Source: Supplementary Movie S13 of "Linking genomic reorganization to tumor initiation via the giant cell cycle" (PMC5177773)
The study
The authors expose human ovarian cancer cell lines to paclitaxel (500 nM, overnight), let them recover in drug-free medium for up to 31 days, and use live imaging, flow cytometry, confocal microscopy and karyotyping to follow the polyploid giant cancer cells (PGCCs) present after treatment and the cells derived from them.

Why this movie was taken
It belongs to a set that tracks cell cycle phase in Hey ovarian cancer cells carrying FUCCI. Here the subject is a PGCC-derived daughter cell after paclitaxel treatment. FUCCI colours: red (Cdt1 reporter), G1; yellow, G1 to S transition; green (geminin reporter), S, G2 and early M; colourless, late M to early G1. Fluorescence is overlaid on a grey transmitted-light image, in a single panel. Time-lapse at 30 min intervals, about 40 h in total; no clock is printed, and the recovery day at the start is not stated. A red scale bar is at lower right; its label is hard to read (possibly 20 µm).

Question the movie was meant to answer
How do the FUCCI colour, shape and number of PGCC-derived cells change over time?

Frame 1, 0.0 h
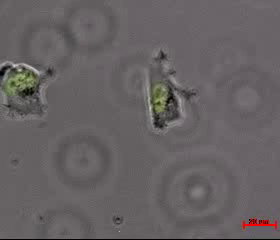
Hey ovarian cancer cells carry FUCCI, a pair of reporters whose destruction follows the cell cycle. The Cdt1 reporter accumulates in G1 and is degraded by SCF-Skp2 once S phase begins (PMC10958192). The geminin reporter builds up through S, G2 and early M, until APC/C destroys it from late mitosis into G1. Paclitaxel stabilises microtubules and jams the spindle, and in other work cells that slip out of this arrest without dividing become polyploid. Some giant cells later give rise to smaller daughters. The movie asks whether such a daughter can run an ordered cycle, dividing and resetting its reporters, or whether it stalls, re-replicates its DNA or dies.

Both cells in view are probably at the G1/S transition or already in S phase: each nucleus holds geminin reporter together with a clear Cdt1 component. The mixture cannot fix the phase, because in the study's untreated FUCCI movie one cell kept both reporters right up to mitosis. Neither cell is in mitosis, since both remain flattened and angular, anchored by branched protrusions, with reporter confined to a compact nucleus. Darker patches within that signal are probably nucleoli, and the dark granules beside the nucleus may be vesicles or lysosomes. Each cell appears to have one nucleus of modest size, which fits a daughter better than a giant cell, but ploidy cannot be read from this image.

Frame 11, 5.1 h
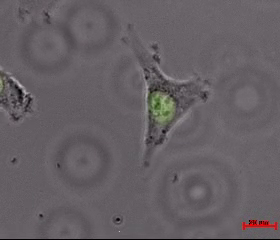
The central daughter is probably moving from the G1/S transition into S phase, because its geminin reporter keeps accumulating. Total nuclear geminin signal rises about 1.7-fold over these 5 h while the Cdt1 signal stays level, so the nucleus looks purer from about 2.6 h through gain of geminin, not through loss of Cdt1 reporter. APC/C-Cdh1 is presumably off, letting geminin build up, but SCF-Skp2 has not yet visibly cleared the Cdt1 reporter. The nucleus also looks broader and rounder, which could mean growth during replication, but a spreading cell flattens its nucleus too.

Meanwhile the cell explores without settling on a front. It extends and withdraws arms on different sides, shifts away and back by about 4 h, and ends as a well-spread, three-armed cell. Such remodelling requires working actin and adhesions, and argues against mitotic rounding or death. The neighbour, also motile, lies mostly out of view, so its cycle cannot be followed.

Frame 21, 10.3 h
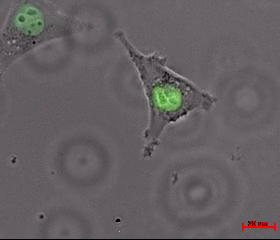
The central daughter is advancing through S phase, perhaps toward G2, with geminin still accumulating while APC/C-Cdh1 stays off. Its total geminin signal rises by a further two thirds between 5.1 and 10.3 h, most clearly from 9.2 h. Its Cdt1 reporter falls by only about 15 to 20 per cent, so the nucleus remains mixed under the brighter geminin signal: SCF-Skp2 clearance of this reporter is slow and incomplete here. The nucleus stays single, intact and similar in size, so rising reporter is not evidence of rising ploidy. FUCCI cannot mark the S/G2 boundary either.

The cell has not rounded for mitosis. It pulls in its lower arm by 6.2 h, regrows it, retracts it again at 9.2 h and re-extends it by 10.3 h. Such repeated turnover, probably actin protrusion alternating with actomyosin contraction, gives little net travel.

The left neighbour has left view. A broader cell enters from above, its nucleus paler, with prominent probable nucleoli, and with geminin but no detectable Cdt1 reporter. It too is in S or G2, but dimness alone cannot place it earlier in the cycle.

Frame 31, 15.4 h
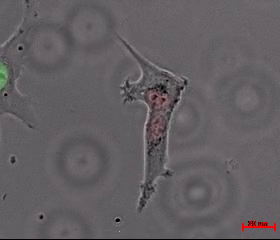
The central daughter has divided its nucleus and entered G1, so it was cycling rather than arrested in G2. At 11.3 h it draws in its arms around a still-compact nucleus. At 11.8 h it is rounded and both reporters fill most of the cell, as expected once the nuclear envelope breaks down. By 12.3 h geminin is gone and a cleavage furrow has pinched the cell into a dumbbell, so APC/C has presumably acted and cytokinesis is under way within about 1 h of the flat state. This argues against a long spindle checkpoint arrest.

Two similar-sized nuclei carry Cdt1 reporter at 12.8 h. Their combined signal matches what the mother held before rounding, so most of it was probably inherited and re-concentrated as nuclei re-formed. It rises by about a third by 15.4 h, which fits new accumulation while SCF-Skp2 activity is low.

The end of cytokinesis is less certain. A waist still marks the furrow at 14.4 h, but by 15.4 h both nuclei sit inside one nearly continuous outline. Two daughters may remain tightly joined, perhaps by a midbody, or the furrow may have regressed. Respreading shows adhesion has recovered. The neighbour stays flat and geminin-positive.

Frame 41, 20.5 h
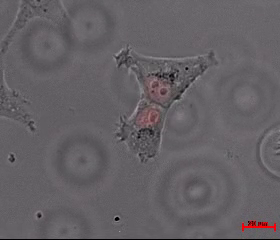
The division has probably produced two separate daughters that remain in contact, rather than one binucleate cell, which weakens furrow regression. By 16.4 h a narrow waist separates them, and by 16.9 h a distinct boundary runs between the nuclei. Each daughter has its own nucleus, granule cluster and protrusions. A thin midbody bridge could still persist, so final abscission is unproven.

Both daughters stay in G1, accumulating Cdt1 reporter to about 1.4 times its 15.4 h level, with no geminin reporter. G1 has now lasted about 8 h, which cannot distinguish normal G1 from arrest. Their nuclei sit near the contact and their granules on the far sides; in other cells, cadherin contacts can orient this polarity. The upper daughter spreads between two anchored corners, while the lower one retracts its long tail.

The geminin-positive neighbour has probably divided too. At 15.9 h it is rounded, with geminin still present, at the edge of view; by 16.4 to 16.9 h geminin is gone and two flat cells occupy its place. The unlabelled nucleus of the upper one, seen at 16.9 to 17.9 h, is therefore probably its G1 nucleus, with Cdt1 reporter too weak to detect.

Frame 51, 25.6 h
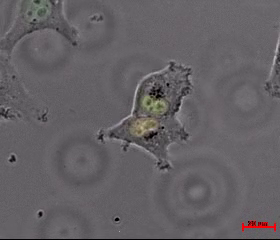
Both daughters are crossing from G1 into S phase, so their long G1 was a passing phase rather than an arrest. Geminin reporter begins to join the Cdt1 reporter by about 21.5 to 22.1 h, if anything slightly earlier in the lower nucleus, and both carry a clear mixture by 24.1 h. Rising CDK2 activity and Emi1 have probably shut off APC/C-Cdh1, sparing geminin, while SCF-Skp2 has yet to reduce the Cdt1 reporter in either cell.

By 25.6 h the upper nucleus looks geminin-dominated while the lower one still looks Cdt1-rich. The upper holds somewhat more geminin and less Cdt1 reporter, but since geminin appeared in both almost together, this is a difference in reporter balance and not proof of an earlier S phase. The divergence favours separate cytoplasms over a binucleate cell, without proving abscission. Both keep one nucleus and their contact while extending and retracting arms, so cycle entry does not halt motility.

The upper-left cell, unlabelled since the neighbour's division, turns geminin-positive again by 24.1 to 24.6 h, about 8 h after that mitosis. It is probably one of the neighbour's daughters entering S phase, still with no detectable Cdt1 reporter.

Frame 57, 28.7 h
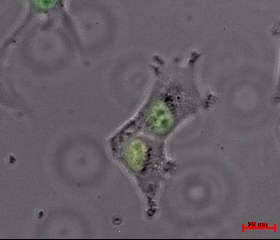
Both daughters are moving deeper into S phase, with geminin rising in both to nearly equal levels by 27.2 to 28.7 h. They differ in the Cdt1 reporter. The upper nucleus loses roughly a fifth of its signal over these 3 h and so becomes clearly geminin-dominated, though still slightly mixed. The lower nucleus shifts from a Cdt1-rich to a geminin-dominated mixture by 28.2 to 28.7 h through geminin gain alone, because its Cdt1 reporter does not fall. SCF-Skp2 is probably more effective in the upper cell, or the lower holds a larger or more resistant pool; inherited p21 or paclitaxel-related damage could contribute, but neither is measured here.

A clear boundary between the nuclei at 27.7 to 28.2 h further supports two cells. Both remain flat and motile: the upper sends out successive broad and narrow protrusions, while the lower withdraws its side arm by 28.2 h. The lower cell's granules now lie beside its nucleus, so the contact-oriented polarity I suggested is not fixed.

Two geminin-positive neighbours appear together at 27.2 h, as expected if both of the left neighbour's daughters have now entered S phase.

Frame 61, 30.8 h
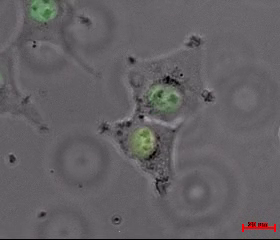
The two daughters accumulate geminin almost in step but clear the Cdt1 reporter at very different rates. The upper nucleus loses a further 40 per cent or so of its Cdt1 signal over these 2 h and becomes almost purely geminin-positive by 30.8 h, while the lower keeps a clear mixture whose Cdt1 component barely changes. Since geminin appeared in both at roughly similar times, the lower cell is probably clearing the Cdt1 reporter more slowly, through weaker SCF-Skp2 activity or a larger inherited pool, rather than starting S phase later. Such retention is not specific to treated cells: in the study's untreated FUCCI movie one cell stayed mixed until mitosis while its neighbours were purely geminin-positive.

The upper daughter contracts and swings its arms sideways by 29.7 h, then respreads into a broad sheet held at three corners. Its nucleus turns, then looks wider and paler by 30.8 h. Flattening or a focus change probably spreads the same reporter over a larger area, so this is not evidence of geminin destruction or DNA gain.

A sharp boundary now separates the daughters along most of their contact, strengthening the case for two cells. Neither rounds for mitosis.

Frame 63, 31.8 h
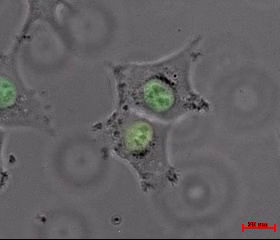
Both daughters remain in S or G2, and the lower is still clearing its Cdt1 reporter slowly. The upper nucleus regains a compact outline and stronger geminin signal by 31.3 h and keeps both at 31.8 h. That supports flattening, or a brief focus change, as the cause of its earlier paleness. The lower nucleus retains a Cdt1 and geminin mixture, perhaps slightly less Cdt1-rich by 31.8 h, though the change is too small to establish faster SCF-Skp2 activity, and its geminin level still matches its sister's.

The lower daughter changes shape most. Its single tail broadens into a ruffled front by 31.3 h, then narrows to two anchored corners, while a fan spreads from its left flank. Actin polymerisation probably drives this spreading, with contraction drawing in the edges between adhesions. Its granules shift beneath the nucleus, so its internal polarity is still changing. The upper daughter draws in its right corner, then re-extends it.

The contact tilts but holds, and neither cell rounds. Two geminin-positive neighbours move separately, one leaving as the other enters.

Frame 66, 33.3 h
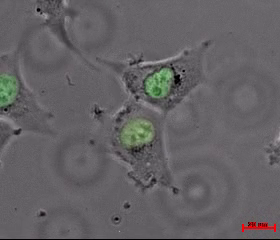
The daughters remain matched in geminin but differ in Cdt1 reporter: the upper has lost nearly three quarters of its S-phase entry level, while the lower is still mixed almost 12 h after geminin first appeared. Both are in late S phase or G2, and the mixture cannot show that the lower cell lags. Any further clearance in it is within frame-to-frame variation, which keeps weak SCF-Skp2 activity or a larger reporter pool plausible.

The upper nucleus carries brighter geminin signal and becomes narrower and indented by 33.3 h, as its cell withdraws the lower-right corner and tapers between two arms. Actomyosin tension is probably squeezing the nucleus and concentrating existing reporter, so brightness alone does not prove new accumulation. The reporter remains nuclear, so the notch is not mitosis. Its granules slide around the nucleus and cluster beside it, perhaps by microtubule transport.

The lower nucleus broadens instead, probably through flattening. Its two lower corners merge into one tail by 32.3 h, which reopens as a ruffled front at 33.3 h. The sisters' contact shortens as the upper cell narrows, but holds.

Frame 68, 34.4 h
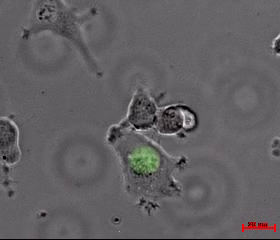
The upper daughter has gone through mitosis and split into two cell bodies, so a paclitaxel survivor's daughter has itself divided, about 22 h after its mother. Still flat with nuclear geminin at 33.3 h, it is rounded by 33.8 h, with the reporter spread through the cell after nuclear envelope breakdown. By 34.4 h two touching bodies have lost geminin, presumably through APC/C-Cdh1 or Cdc20, and show no clear Cdt1 signal, as expected in late M or early G1 for progeny of a cell that had cleared most of its Cdt1 reporter. Passage within about 1 h argues against prolonged spindle checkpoint arrest, but abscission and accurate chromosome segregation are unproven. The clear, granule-free cap on one body is probably a cortical bleb, not a third daughter.

The left neighbour also rounds with diffuse geminin and then loses it, suggesting mitotic exit, about 18 h after the division seen there earlier.

The lower sister stays flat in S or G2. Its nucleus looks greener as geminin rises and Cdt1 reporter falls slightly, but well over half of that reporter persists. Its nucleus turns grainier, with nucleoli harder to see: possibly early chromatin condensation, or a focus change.

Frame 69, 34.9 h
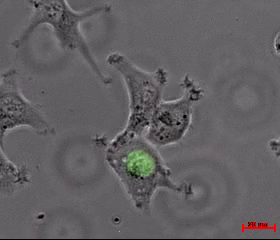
The two newest daughters are leaving mitosis and entering early G1, rebuilding their adhesions within about 30 min of rounding. The left one stretches into a flat cell held at two far corners, and the right one spreads behind a ruffled arm. As mitotic CDK1 activity falls, integrin adhesions and Rac/Arp2/3-driven actin probably recover. Geminin reporter is still absent, and a very faint Cdt1 tint over both probable nuclei is close to background; it could be the last of their mother's reporter, carried through mitosis, or the first new G1 signal. The clear cap has gone, which supports a bleb that was reabsorbed. The daughters remain in contact, so abscission is unproven.

The left neighbour has also flattened, apparently into two unlabelled cells, which strengthens the case that it divided.

The older lower sister stays in S or G2. Its geminin-positive nucleus remains round and grainy, but the cell keeps its adhesions, narrowing to a tail and side arm. Without rounding, the chromatin condensation I suggested remains unconfirmed.

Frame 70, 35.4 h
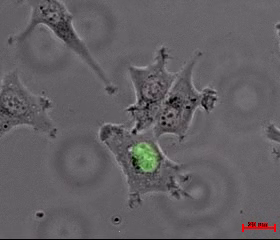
The two newest daughters are settling into early G1 and rebuilding interphase nuclei. The left one's nucleus is now round and distinct, with a faint Cdt1 tint clearer than at 34.9 h. Geminin stays absent, so the reporters have reset about 1 to 1.5 h after mitosis. The pair's combined Cdt1 signal is no more than their mother held, however, so inherited reporter concentrating in re-formed nuclei could explain it as well as new synthesis. The right nucleus is barely tinted but contains several sharp dark bodies, probably nucleoli re-forming as ribosomal RNA synthesis resumes.

The left daughter pulls in its long upper arm and re-spreads from several short corners, while the right one flattens, extending a new arm upward beside a ruffled lobe. A bright boundary between them supports two cells, without proving abscission.

The older sister is still in S or G2. Its geminin signal is brighter in an oval nucleus, but the cell is broadening, with a new lobe toward the left, rather than rounding. This further weakens my suggestion of chromatin condensation; nuclear reshaping could also contribute to the brightness.

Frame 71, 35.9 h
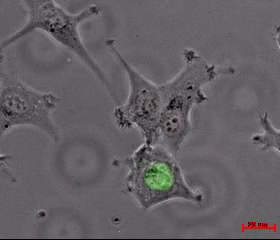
The older sister is still in S or G2, but it has begun to contract. Within 30 min it withdraws the left lobe and lower foot it had just extended, leaving a puckered left edge, a small adhesive tip still attached outside it and one tapered right arm. Actomyosin tension is probably pulling the edge in as adhesions release. This could be the start of mitotic rounding, but the cell has retracted and respread before, and geminin reporter stays confined to a sharply bounded nucleus, so the envelope appears intact. The nucleus is rounder and shifted with the cell body, and granules now overlie part of it.

The two newest daughters remain in early G1. The right nucleus now carries a faint Cdt1 tint like its sister's, around clearer probable nucleoli, fitting parallel G1 re-entry. That cell polarises, spreading a broad ruffled sheet up and away from its sister with granules between nucleus and front. The left daughter instead sends out one long, thin arm and keeps a ruffled foot.

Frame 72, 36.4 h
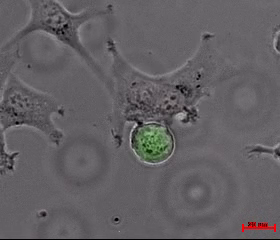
The older sister has entered mitosis, so its contraction at 35.9 h was probably the start of rounding, and my caution about another temporary retraction proved too strong. Within 30 min it releases its right arm and lower edge and becomes a smooth sphere, as rising CDK1 activity probably dismantles adhesions while cortical actomyosin and osmotic pressure round the cell. It rounds up against its two nieces, where contact remains. Geminin reporter now fills most of the cell and is dimmer than in the nucleus before, but its total is little changed, which fits release after envelope breakdown with APC/C yet to destroy it. No metaphase plate can be made out.

Mitosis follows about 2.5 h after its sister's. Cdt1 reporter still present in the rounded cell shows that incomplete clearance did not block mitotic entry; whether it is connected with the delay is unknown.

The nieces stay in early G1 with faint Cdt1 signal. Their nuclei now lie side by side and the boundary is hard to see, probably from overlap rather than fusion, as they spread between far anchored corners.

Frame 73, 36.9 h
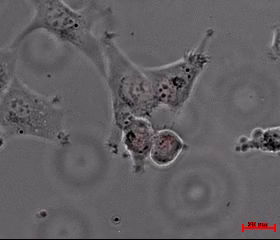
The older sister has exited mitosis and divided into two cell bodies, so the starting cell now has four granddaughters. It was flat at 35.9 h, round at 36.4 h and split by 36.9 h, so despite its slow Cdt1 reporter clearance it passed the spindle checkpoint as quickly as its sister. Geminin reporter has vanished from both bodies, presumably through APC/C. The left one already extends a foot, while the right one is still rounded; they touch, so abscission is unproven.

Both show weak central Cdt1 signal, clearer than in their cousins just after division. Reporter their mother never fully cleared may have been unmasked by geminin loss, although compact nuclei would also concentrate new reporter.

The cousins stay in G1. A boundary again separates their nuclei, supporting overlap rather than fusion. The right one narrows toward its far corner, with sharper probable nucleoli and slightly clearer Cdt1 signal. A cell at the right edge is blebbing, but death cannot be distinguished from contraction.

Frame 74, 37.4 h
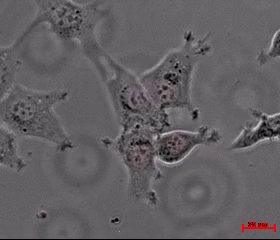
The two newest daughters are leaving mitosis and re-entering G1, about 30 min after their mother split. Both have flattened and regained traction: the left one, already well spread, extends its foot into a broad lower sheet, while the right one turns from a sphere into a teardrop with a ruffled arm pointing away from its sister. Integrin adhesions and Rac-driven actin are probably recovering as CDK1 activity falls. Their nuclei are now distinct, with Cdt1 reporter and no geminin. As each nucleus spreads its signal becomes more diffuse, while the pair's total stays close to what their mother carried, so most of it is probably inherited reporter rather than new.

The cousins remain in G1 with faint Cdt1 signal and a sharp boundary between them. The right one broadens, dropping a new anchored corner beside the gap above its niece.

The cell at the right edge has lost its blebs and spread a tapered, ruffled front, so it was probably undergoing reversible cortical contraction rather than dying.

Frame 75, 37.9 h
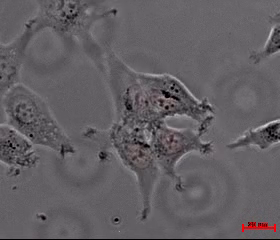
The four granddaughters remain in G1 with weak Cdt1 reporter and no geminin, and the last of them has now finished its post-mitotic respreading. That cell, a teardrop at 37.4 h, loses its bright rounded edge, flattens and plants a second foot below, beside its ruffled right arm. Its nucleus spreads with it and keeps its Cdt1 signal, but neither it nor its sister shows a measurable gain since dividing, so inherited reporter still accounts for most of it. The older pair differs: starting almost without reporter, its combined signal has risen more than twofold since 34.4 h, which fits accumulation while SCF-Skp2 activity is low. The younger cell's sister draws its broad lower sheet into one narrow tail, probably by actomyosin contraction between fixed adhesions.

The right cousin reverses direction: it gives up its branched upper arm and builds a ruffled front to the side and down, reaching its niece's arm and nearly enclosing the gap between them. Rac-driven actin has probably switched to a new edge, perhaps as the old adhesions failed; whether the two cells actually join is unclear. The boundary between the cousins is fainter, again probably overlap, since both nuclei remain distinct.

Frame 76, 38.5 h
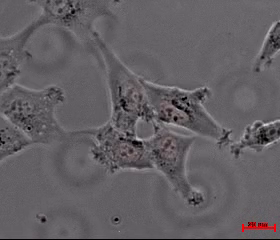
The four granddaughters remain in early G1 while they pull apart at their margins. Each has one distinct nucleus with weak Cdt1 reporter and no geminin. The signal looks slightly clearer in the right cousin, but separation from its overlapping sister could explain that. A sharp boundary again divides the cousins, which supports overlap rather than fusion.

A small cleft between the two lower sisters has probably opened into the round gap where they meet the left cousin, while the older gap beneath the right cousin narrows to a slit. Actomyosin tension is probably opening weak contacts between cells still held at their outer adhesions. The lower-left cell gives up its tail, leaving a concave edge and a ruffled left flank. Its sister trades its right arm for one long lower foot, so the arm-tip meeting with the right cousin did not last.

The cell at the right edge blebs again, which favours recurrent cortical contraction, though early death is not excluded.

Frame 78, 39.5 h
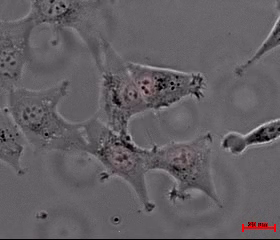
The four granddaughters remain in G1 and are beginning to disperse, with the older of the two pairs now about 5 h past mitosis. All four nuclei keep Cdt1 reporter without geminin. The signal is clearest in the right cousin, which fits continued accumulation, though its narrower nucleus could also concentrate existing reporter.

The right cousin first drops its lower arm and presses against its niece by 39.0 h, closing the slit while the round gap widens. Within 30 min they separate, opening that gap into a bay. Opposing traction probably broke a weak, immature junction; faint lines across the bay may be retraction fibres. The cousin now tapers to a spiky front, while the niece spreads into a several-cornered sheet, joined to its sister only by a narrow neck. That neck is too broad to identify as a midbody, so abscission stays unproven.

The right-edge cell flattens its blebs by 39.0 h, then forms one large bleb, further supporting recurrent cortical contraction.

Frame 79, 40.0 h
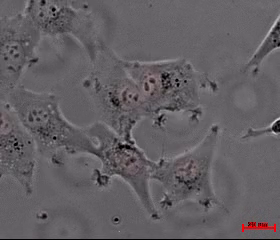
The four granddaughters remain in G1, each with one nucleus holding Cdt1 reporter and no geminin. The older pair, about 6 h past mitosis, now carries roughly four to five times the Cdt1 signal it had just after dividing, a clear G1 build-up. The younger pair has stayed level at what it inherited. The earlier generation's G1 lasted roughly 9 h before geminin appeared, so none is overdue, and the movie cannot show whether they will cycle again.

The right cousin abandons its single tapered front within 30 min and spreads into a broad sheet with separate spiky tips, probably as Rac-driven actin activity splits among several adhesion sites. The left cousin also broadens, and its Cdt1 signal now nearly matches its sister's, so overlap or nuclear shape probably explained part of the earlier difference. The niece stretches a corner up toward the right cousin, but the bay stays open, crossed by a thin strand that fits a retraction fibre. The neck to her sister persists, leaving abscission unproven.

The right-edge cell replaces its large bleb with a thin, forked arm, again favouring reversible cortical contraction over death.

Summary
FUCCI reports when cell-cycle ubiquitin ligases act: SCF-Skp2 clears the Cdt1 reporter after S phase begins, and APC/C destroys geminin from late mitosis through G1. The starting cell carried both reporters; its geminin rose almost threefold by 11.3 h while Cdt1 reporter fell only slightly. It rounded by 11.8 h and was furrowed and geminin-free by 12.3 h. Its two nuclei inherited the remaining Cdt1 reporter, then added more through G1. A boundary by 16.9 h supported two daughters. Geminin reappeared at about 21.5 to 22.1 h, after roughly 9 h of G1, and rose almost equally in both. The upper daughter cleared most of its Cdt1 reporter, rounded at 33.8 h and split by 34.4 h. Its sister kept much of it, rounded at 36.4 h and split by 36.9 h. At each division geminin spread as the cell rounded, fitting nuclear envelope breakdown, then vanished. At 40.0 h four motile granddaughters were in G1. A left neighbour probably divided at about 15.9 h, and a geminin-positive cell there rounded again at 33.8 h.

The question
The movie answers this clearly for one lineage, but only partly for PGCC-derived cells in general. Reporter state ran from a geminin-rich mixture (0.0 to 11.3 h) to Cdt1 alone (12.3 to 21 h), a mixture (from 21.5 to 22.1 h) that became nearly pure geminin in one daughter only, then Cdt1 alone after loss of geminin (34.4 to 40.0 h). Cells were flat and branched in interphase, round in mitosis (11.8, 33.8 and 36.4 h), then spread again within about an hour. Number rose from one to two (furrow at 12.3 h), three (34.4 h) and four (36.9 h). The movie does not show the PGCC origin, ploidy, chromosome segregation, final abscission or later fate.

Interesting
1. Sisters with matching geminin levels cleared the Cdt1 reporter very differently: the upper lost nearly three quarters of it by 33.3 h, the lower little, and the lower divided 2.5 h later. The difference is certain, a link to paclitaxel doubtful, because an untreated Hey cell in the study's control movie (S8) also kept a mixed signal until mitosis. p21, which SCF-Skp2 helps degrade in other cells (PMC5364389), or unequal reporter pools could contribute. Imaging p21, 53BP1 and PCNA alongside FUCCI in many sister pairs, treated and untreated, would test it.

2. Cdt1 signal right after division is not always new. The mother and the lower sister passed on their uncleared reporter almost in full, whereas the upper sister's progeny started nearly unlabelled and built up signal four- to fivefold by 40.0 h. I am confident of the trend from the overlaid, compressed signal; separate raw channels and a translation block would settle how much is newly made.

3. All three tracked mitoses went from flat to furrowed or split within about 1 h, so residual paclitaxel probably no longer held the checkpoint. I am confident about the speed at 30 min sampling, but fast exit could still missegregate chromosomes. Faster imaging of H2B and tubulin, then karyotyping of the progeny, would tell.

